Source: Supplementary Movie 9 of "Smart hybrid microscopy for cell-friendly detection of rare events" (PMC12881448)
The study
The authors build a microscope that watches living COS-7 cells (African green monkey kidney line) in phase-contrast, while a neural network scores each image for a chosen event. When the score passes a threshold, fluorescence imaging is switched on alongside phase-contrast, to limit light damage.

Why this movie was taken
It is one of four example time-lapses using the network trained to look for mitochondrial division sites. Cells are stained with MitoTracker, which marks mitochondria; no genetic change or drug treatment is stated. Left: phase-contrast (gray), with any above-threshold event score overlaid in orange. Right: MitoTracker fluorescence (magenta, display colour); this panel is black and labelled "inactive" when fluorescence is off. In this paper's phase-contrast images, tubular organelles are mitochondria; spherical ones may be lipid droplets or lysosomes. Widefield, 63x oil objective, 37 °C, 1 frame per second; the printed clock runs from 0 to 25 s. Scale bar 10 µm.

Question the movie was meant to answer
Where and when, if at all, does the network score pass threshold, and what do the mitochondria at that place do in phase-contrast and in fluorescence?

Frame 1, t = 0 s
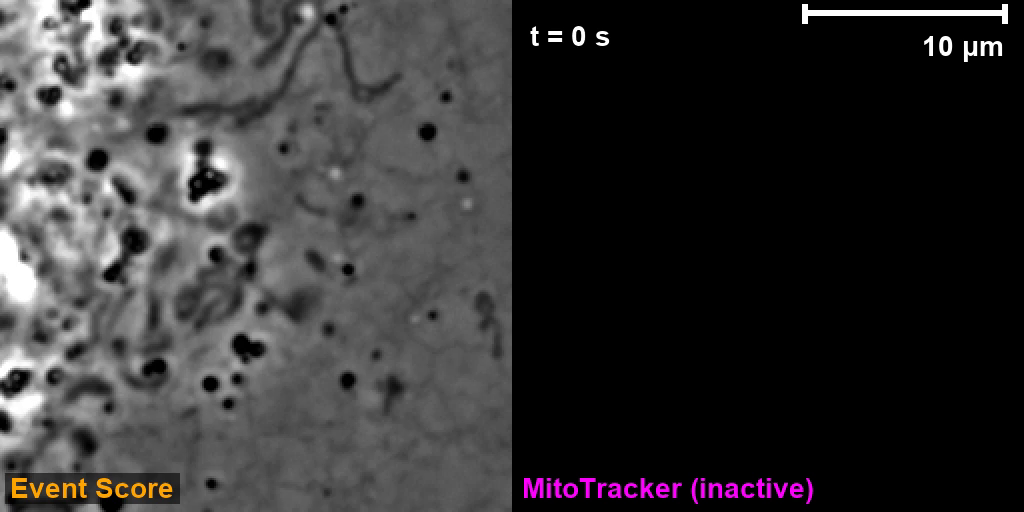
This COS-7 cell is flattened against the glass, so its mitochondria can be followed without a label where the cytoplasm is thin. The thicker region, probably near the nucleus, is crowded with organelles and bright with phase halos, while the thin periphery holds a few long dark tubules, the mitochondria, among dense spheres that may be lipid droplets or lysosomes. A faint mesh in the periphery could be endoplasmic reticulum, but phase contrast alone cannot identify it.

From other work, mitochondria travel along microtubules and continually fuse and divide. At a division site, ER and actin help narrow the tubule, then Drp1 assembles into a ring and constricts it until it splits, typically within tens of seconds, so one frame per second should resolve the steps. Division helps distribute mitochondria and separate damaged parts. The experiment asks whether a tubule takes on a shape the network reads as a division site, and whether MitoTracker then shows narrowing or separation.

For now, the clearest mitochondria are slender tubules, including two arms that converge beside a dark granule at the edge of the field; whether they are joined there is unclear. No score passes threshold and MitoTracker imaging is off, so the black panel says nothing about mitochondrial staining.

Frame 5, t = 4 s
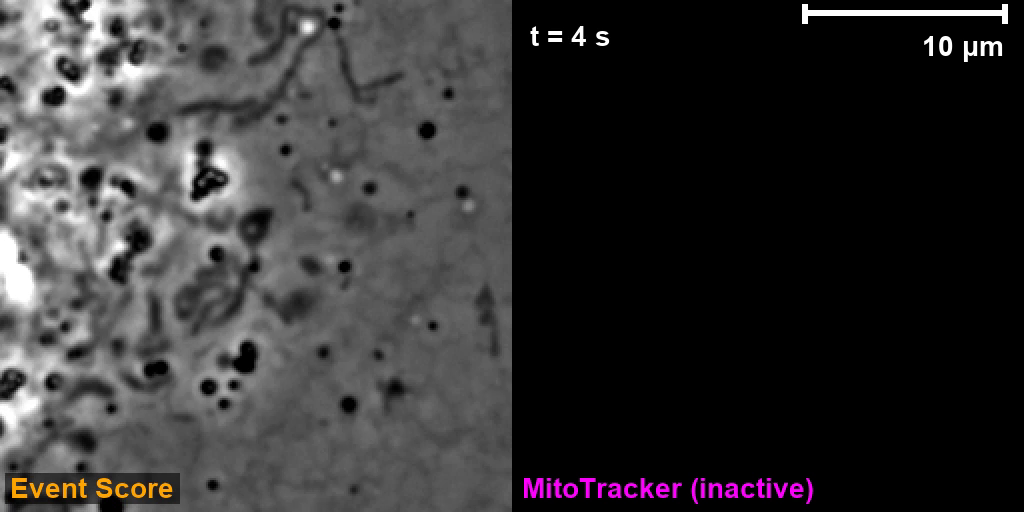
The cell is moving and reshaping its organelles, but no mitochondrion visibly divides and no score passes threshold, so MitoTracker stays off. The fastest mover is a small dense sphere that runs about 3 µm in 4 s, from the thin periphery past a cluster of larger spheres without joining it. At roughly 0.8 µm/s this is probably motor-driven transport along a microtubule. A larger sphere further out advances about 1.2 µm in the same time, slow enough that cytoplasmic flow could contribute. Two touching spheres near the crowded region separate briefly and meet again, so contact between them is not evidence of fusion.

The mitochondria deform without breaking. The outer of the two converging arms sharpens from a soft hook into an angular bend and already carries a short second prong there. Nearby, a ring-shaped organelle, possibly a looped mitochondrion, is drawn into a corner toward the cell periphery while its opposite side meets a slender tubule at a narrow neck, where a small dark granule sits. The ring therefore seems pulled outward while held at the neck. The neck could be a constriction or a contact; no separation is visible.

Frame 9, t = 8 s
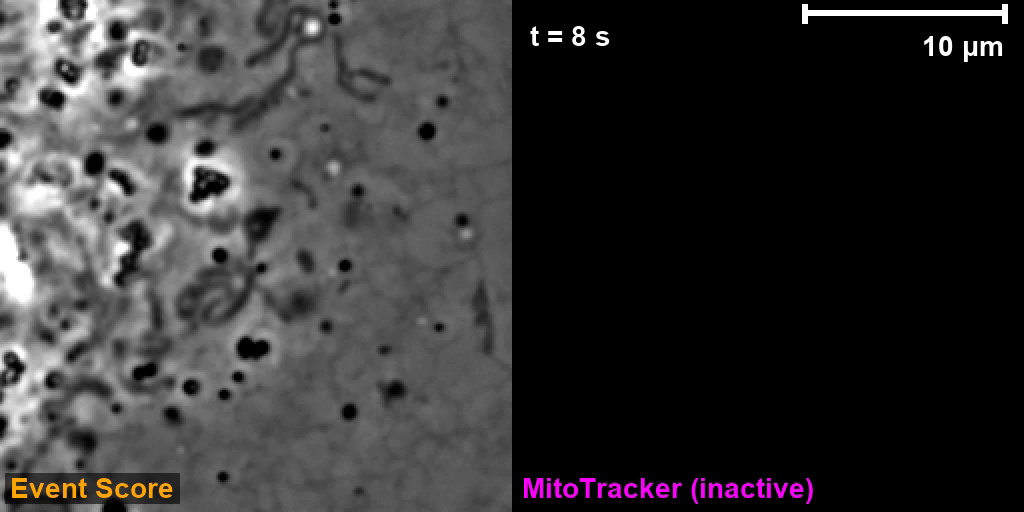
The outer peripheral arm rearranges its branch rather than splitting. The short prong at its bend was already there, and between 5 and 8 s the base of the longer prong shifts about 1 µm back along the arm, so the two prongs open into a clear fork. A motor may be dragging the branch point, or two overlapping mitochondria may be sliding past each other; phase contrast cannot separate these.

The ring-shaped organelle is stretched between two attachments. Its corner toward the periphery lengthens to a point at 7 s, and its neck draws out into a thin stem. When the granule beside the neck shifts aside at 6 s, the stem can be followed to the tubule, which favours a physical link over a focus change. At 7–8 s the last half-micrometre becomes too faint to follow, so either a very thin bridge or a brief gap is possible.

The small sphere that ran past the dense cluster probably continues as the one that covers another 3.6 µm or so in 4 s, passing a larger sphere without merging. Near 1 µm/s over about 8 s, this is a long run, probably by a microtubule motor. No score passes threshold, so MitoTracker remains off.

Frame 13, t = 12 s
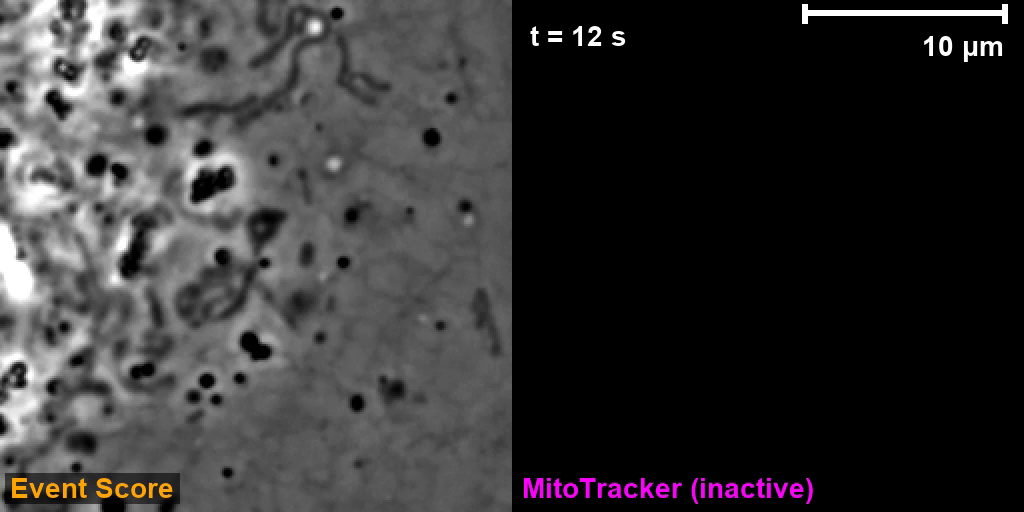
The mitochondria stay under changing mechanical load, but none convincingly divides and MitoTracker remains off. At the suspected constriction the link is not stable: it is visible at 9 s, but at 10 s the tubule's tip swings outward with the granule at its end and the ring's stem stops short of it, leaving a faint gap. The granule sits slightly apart again at 11 s, and by 12 s the stem and tubule lie close once more. This weakens the case for a continuous thread: they may be two mitochondria touching end to end, or a bridge too thin to see.

The forked arm keeps both prongs, but they swing closer together, and a short hooked filament straightens, which suggests shifting cytoskeletal forces.

The sphere that ran past the larger one goes on about 1 µm along the edge of the crowded region, then at 10 s reverses along nearly the same line and covers about 2.4 µm in 2 s, ending beside other spheres. Retracing its track fits bidirectional microtubule transport, probably with dynein and kinesin alternating, better than cytoplasmic flow, since neighbours do not share its reversal.

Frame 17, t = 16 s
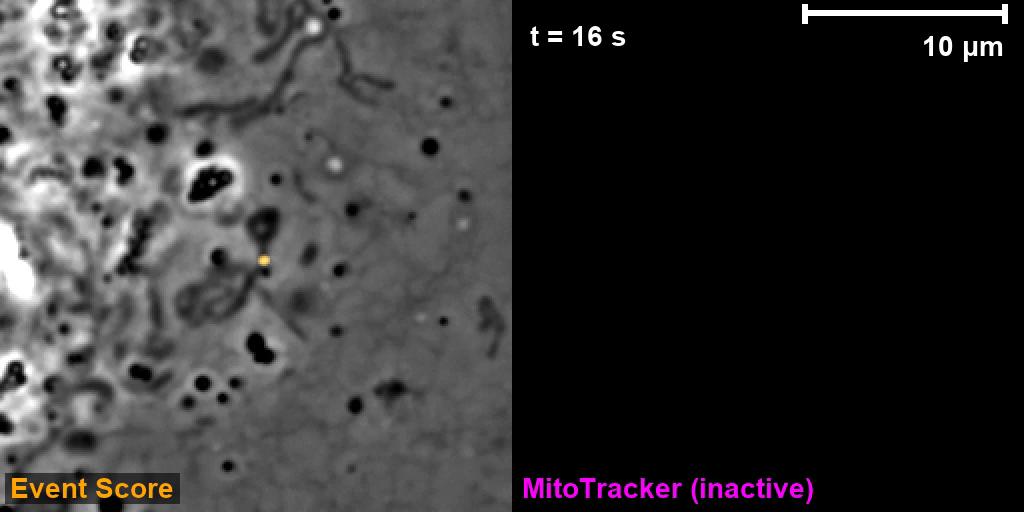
The link between the ring-shaped organelle and the neighbouring tubule now looks like a division site to the network: the score first passes threshold there at 15 s and stays above it at 16 s. MitoTracker is still inactive, so neither the organelle's identity nor a split is confirmed.

The ring's stem, tapered and slightly oblique at 12–14 s, straightens to run directly to the tubule's tip, while the corner on the ring's outer side blunts by 16 s and the body rounds up. A rounded body tethered by a thin neck is the shape expected when tension draws a mitochondrion out, and in COS-7 cells such necks can go on to divide (PMC10998583). ER, actin and Drp1 would probably act here, though none is visible. The alignment makes one continuous mitochondrion more plausible than at 12 s, but end-to-end contact remains possible because the score mark covers the narrowest point.

The small granule stays at this junction. It could be a lysosome; in other cells lysosomes were present at over half of division sites (PMC8429648), but phase contrast cannot identify it. The forked peripheral arm keeps both prongs and draws no score.

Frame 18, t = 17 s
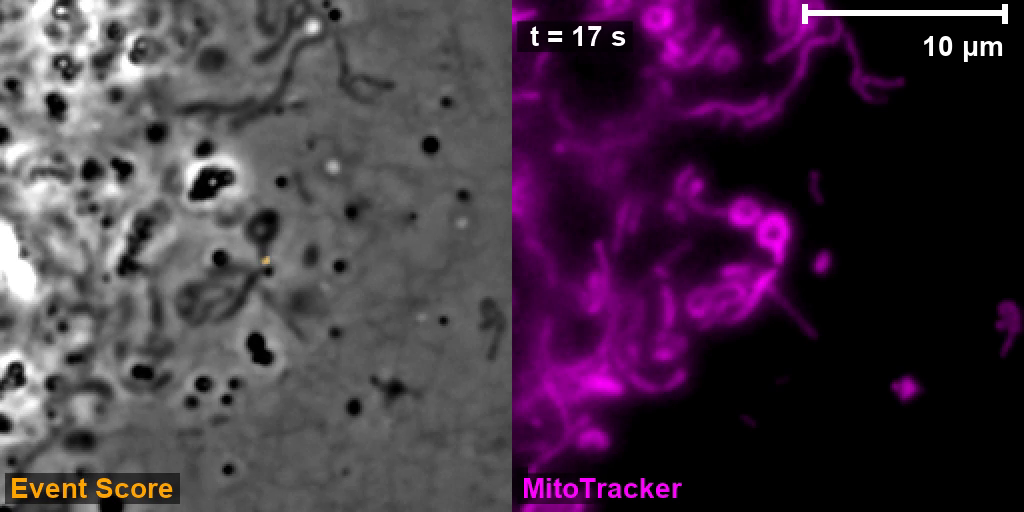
The suspected division site lies on mitochondrial material: MitoTracker imaging switches on at 17 s and labels both the ring-shaped organelle and the neighbouring tubule. The ring's stem tapers to a dim, pinched point where it meets the tubule, close to the score mark. That fits a constriction, where little matrix or inner membrane would remain, but widefield blur could hide a gap, so a thin bridge, a completed split and end-to-end contact all remain possible. The score mark shrinks and fades although the phase-contrast shape barely changes, so its decline does not show that division has finished.

The ring's hollow staining fits a looped or doughnut-shaped mitochondrion, with a second stained ring touching it. An indented spheroid could look the same in widefield. A faint thin process, visible in phase contrast from the start as a dark filament, is also stained and meets the tubule near the pinch; whether it belongs to the tubule or to another mitochondrion in the same cluster is unclear.

Most dense spheres in the thin periphery lack stain, supporting lipid droplets or lysosomes, while the forked arm stains along both prongs, confirming it as mitochondrial.

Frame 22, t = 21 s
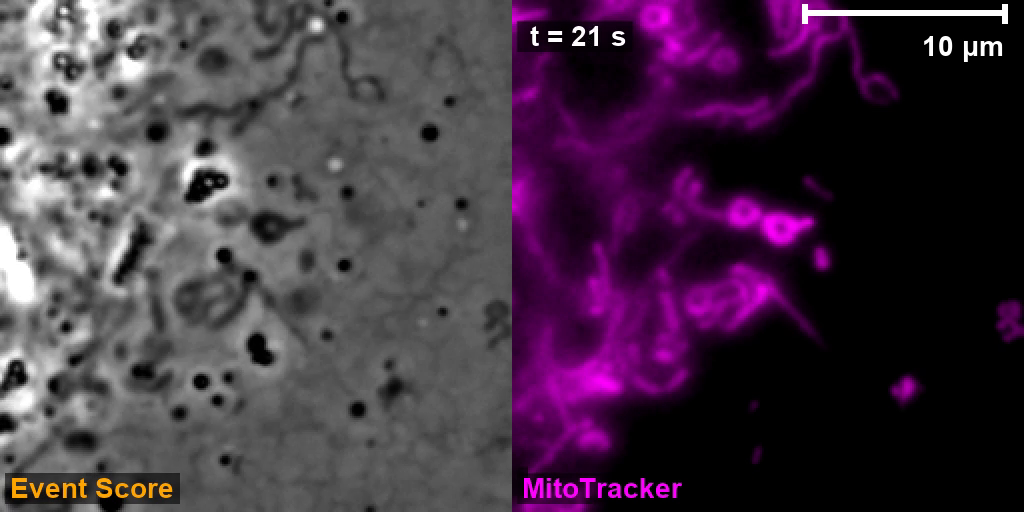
The pinched mitochondrial link breaks between 18 and 19 s, 3–4 s after the network first flagged it. At 18 s the ring's stem still reaches the tubule at the dim pinch. At 19 s phase contrast shows the stem still pointing at the tubule across a clear gap, and fluorescence, apparently caught slightly later, shows it already shortened, with about 1 µm between the partners. By 21 s the gap is about 1.7 µm. The stem merges into the ring's body and the tubule's tip draws back about 1 µm, so both ends recoil, as expected when a stretched bridge is cut. This favours division, probably completed by Drp1, though two mitochondria detaching after tight contact cannot be excluded. The small granule stays with the retreating tubule tip.

The ring at once extends a point toward the cell periphery, longest at 20 s and slightly shorter at 21 s. It had carried a corner on that side until about 15 s, so an outward pull probably existed before the break. The score is already gone by 18 s, so it marked the constriction rather than the separation.

Meanwhile the forked arm's prongs converge into a loop by 19 s, which persists. Their tips may have fused or merely touch.

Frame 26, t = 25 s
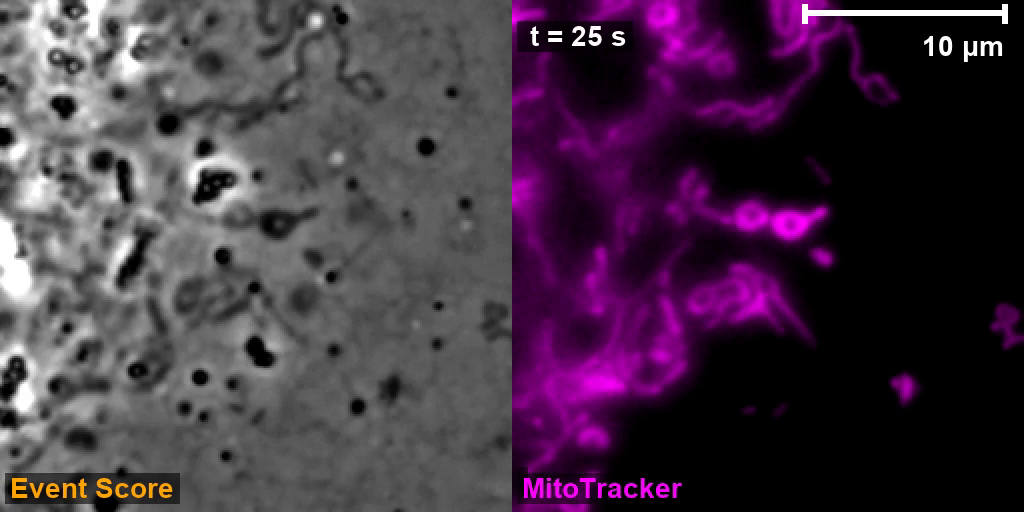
The ring-shaped mitochondrion stays apart from the tubule it left, with an unstained gap of about 2 µm through 25 s. A brief slip in focus or contact would probably have reversed by now, so this supports a real separation. It still cannot tell Drp1-driven division from two touching mitochondria letting go.

Once free, the ring is pulled outward. Between 22 and 24 s the tip of its point advances about 1.2 µm, roughly half by lengthening and half because the body is drawn along; by 25 s the point shortens slightly and bends. This suggests a motor or tether pulling on the tip. The partner tubule also changes direction: from 22 s its recoiled end sends out a new short strand toward the periphery, reaching about 1 µm further by 25 s. The older thin process beside it now looks separate from the tubule and continuous with another mitochondrion in the cluster.

The forked arm's loop becomes angular but stays closed. At 25 s the outer prong's tip projects past the dimmer inner one, so the tips can still be told apart; this favours contact, though fusion is not excluded. Near the crowded region, dense spheres line up into a rod, probably by clustering along a microtubule.

No new score appears, so the network flagged only this one site, 3–4 s before it parted.

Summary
Mitochondria in this flattened COS-7 cell form a network that is pulled and bent while dense spheres travel past, one in a run of about 10 s that then reverses, suggesting microtubule motors. A peripheral mitochondrion with a short side prong opens into a clear fork at 5–8 s. From the start, a ring-shaped mitochondrion meets a neighbouring tubule at a narrow neck beside a small granule, with a corner drawn toward the periphery on its other side. The neck stretches into a stem by 6 s; the link becomes faint at 7–8 s, shows a gap at 10 s and is visible again by 12 s. At 15 s the stem aligns with the tubule and the network flags the link. MitoTracker, on from 17 s, labels both partners and shows a dim pinch. The link parts between 18 and 19 s, both ends recoil, and the gap widens from about 1 µm to about 2 µm by 25 s. Both freed ends then extend toward the periphery: the ring as a point, the tubule as a short new strand. From other work, ER, actin and Drp1 drive such divisions, but none is labelled here. The fork's prongs meanwhile close into a loop by 19 s.

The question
The score passes threshold at one site only, the narrow link between the ring-shaped mitochondrion and the neighbouring tubule. It appears at 15 s, remains at 16 s, fades at 17 s and is gone by 18 s. In phase-contrast, the link at 14–18 s is a stem meeting the tubule tip, and at 19 s a gap. In fluorescence, the two are joined or touching at a dim pinch at 17–18 s, then separated at 19 s and still apart at 25 s. The movie clearly answers where and when, and that separation followed. It answers only partly whether this was division: fluorescence began after detection, the phase-contrast link was interrupted or too thin to see around 10 s, and contact release remains possible.

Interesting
The fork's prongs converge into a closed loop (19–25 s). Fusion of a mitochondrion with itself could be one way rings form, but the tips can still be told apart at 25 s, so contact is at least as likely. Photoactivating matrix GFP in one prong would show whether it spreads across the tips; losing mitofusins should prevent fusion.

The flagged mitochondrion and a paler neighbour look ring-shaped in phase-contrast from the first frame. Doughnut shapes accompany stress such as hypoxia in other cells (PMC12377718), but these rings predate the fluorescence imaging in this movie, so that light did not cause them. Dye or earlier handling might have. In cells treated with an uncoupler, most apparent rings were really indented spheroids (PMC5762872), which widefield cannot distinguish. Three-dimensional imaging of unstained and stained cells, and membrane potential measured with TMRM, would help.

The ring was pulled two ways before it separated: a corner pointed outward for most of the first 15 s while the stem held it to the tubule, and within about a second of the break a point grew out on that same outer side. Tension may therefore have helped break the link. Pulling force alone can draw out thin mitochondrial tubules that then divide in COS-7 cells, with Drp1 and ER involved (PMC10998583). That the same happened here is a guess; imaging microtubules, ER and Drp1 together, with brief microtubule depolymerisation, would test it.

